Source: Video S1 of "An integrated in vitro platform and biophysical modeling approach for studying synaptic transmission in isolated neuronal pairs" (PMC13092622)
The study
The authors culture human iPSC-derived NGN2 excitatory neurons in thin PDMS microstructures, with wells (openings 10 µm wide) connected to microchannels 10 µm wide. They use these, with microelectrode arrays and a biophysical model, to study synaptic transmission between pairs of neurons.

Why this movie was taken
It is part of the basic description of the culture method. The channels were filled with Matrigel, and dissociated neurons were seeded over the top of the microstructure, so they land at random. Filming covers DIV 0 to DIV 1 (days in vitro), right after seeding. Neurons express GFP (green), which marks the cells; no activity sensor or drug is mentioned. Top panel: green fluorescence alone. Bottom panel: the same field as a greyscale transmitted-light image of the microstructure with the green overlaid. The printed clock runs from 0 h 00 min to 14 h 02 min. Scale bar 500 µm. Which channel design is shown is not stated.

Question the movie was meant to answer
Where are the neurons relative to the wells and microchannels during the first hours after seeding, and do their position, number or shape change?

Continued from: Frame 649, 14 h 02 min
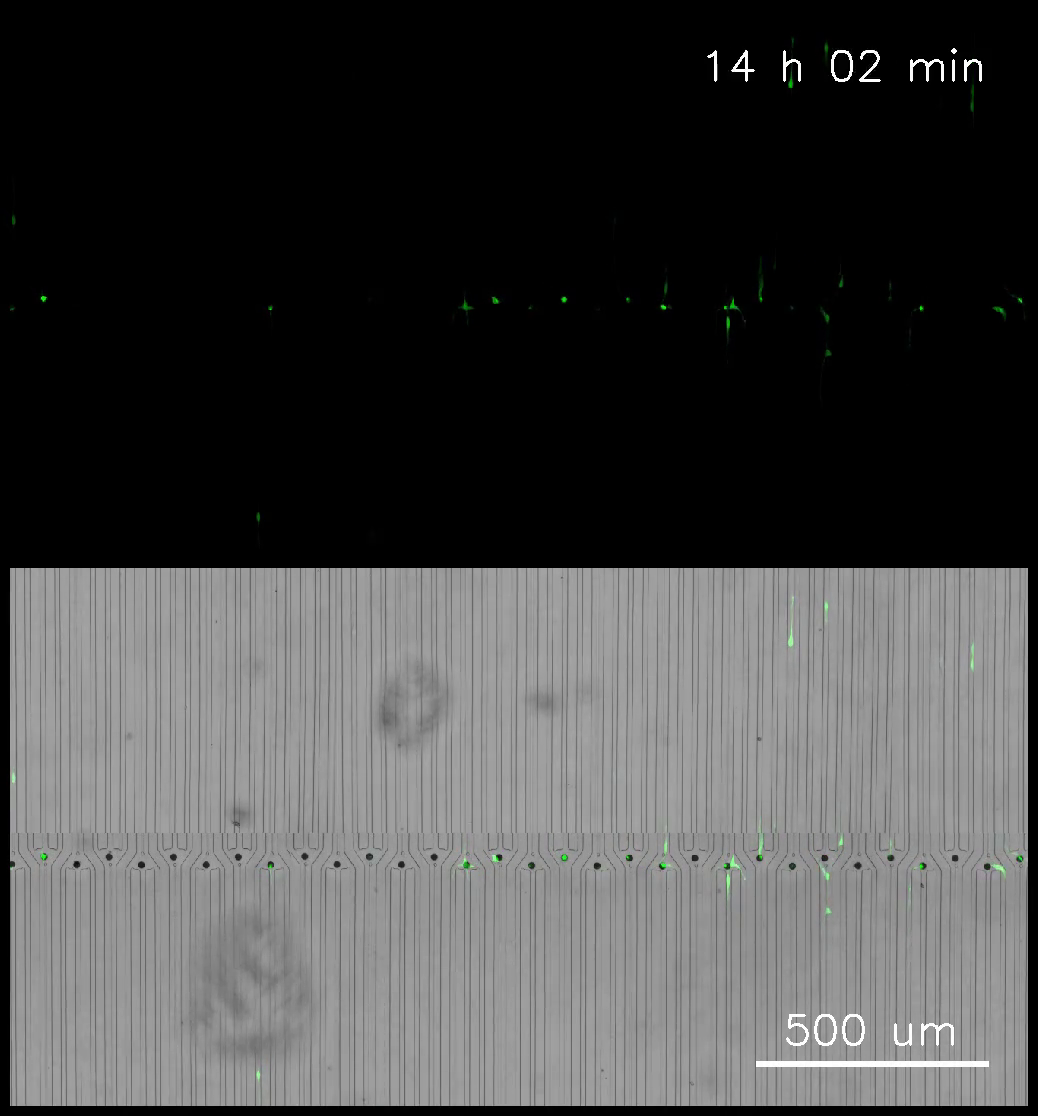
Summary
Freshly seeded NGN2 neurons attach to Matrigel, extend processes and migrate, while the channels restrict most movement to one axis. At clock zero about a dozen GFP cells are visible, mostly compact and at wells. Over the first two hours some extend processes and others move. One pair makes an excursion into one channel, turns back through its well and travels along the opposite channel. It returns and separates from about 4 h 35 min; one member then runs about 270 µm by 6 h 45 min, halts, and heads back just after 8 h. The cells converge on the well near 11 h 15 min, share a channel about 45 µm apart, and separate again.

Other neurons barely move their somata but repeatedly grow and withdraw processes; one thin neurite reaches about 150 µm or more several times, regrowing at 1–3 µm per minute and withdrawing at 3–4. One neuron creeps inward from the far end for hours at about 0.4–0.7 µm per minute. By 14 h 02 min roughly twice as many GFP bodies are visible, and several have processes in channels. Growth cones, adhesion and actomyosin probably drive this, but GFP shows only position and shape.

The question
Partly answered. At 0 h 00 min most labelled neurons are in or beside wells, with three about 150 to 600 µm out along channels. By 1 h 57 min and 8 h 24 min some have moved tens to hundreds of micrometres, crossed wells or reversed, while several well residents stay within a few micrometres. At 14 h 02 min cells remain concentrated at the wells, and shapes include single-process and compact forms and one star-like patch that is probably two overlapping cells.

Visible number rises, but I often called new signals arrivals from above. Some wells were already faintly fluorescent at clock zero and brightened, and at least two others lost their GFP and later regained it, so movement in depth, rising GFP or a change in focus could explain part of it. Unlabelled cells, depth and identities during overlap remain unresolved.

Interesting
1. One neuron runs out at up to 6–7 µm per minute with a tapered front, returns at about 5 with no clear process, and later crosses a well at about 1.4 behind a thin one. It may switch between confined, weakly adhesive motility and nucleokinesis. Neocortical neurons average about 2 µm per minute within steps [PMC2440755]. The speed and reversals are clear; the mechanism is a guess, and local flow is possible. Tracer beads, actin and membrane imaging, and myosin inhibition would test it.

2. One distant neuron keeps its soma nearly fixed for 14 hours. It loses its well-facing process about five times, while the outward one, formed around 3 h, shortens and regrows but is not lost. Polarity may be tried and revised without soma movement. I am fairly confident of the shape change, but not that it is axon selection. Centrosome and kinesin-1 motor-domain reporters would help.

3. The neurons of one well meet and separate again, while two at another well still overlap at the end. Contact may be too brief for adhesion, may repel, or channel geometry may simply bring cells together by chance. Confidence is low, with few encounters and uncertain contact. Two-colour labelling, many tracked encounters compared with single-cell controls, and N-cadherin perturbation could distinguish these.

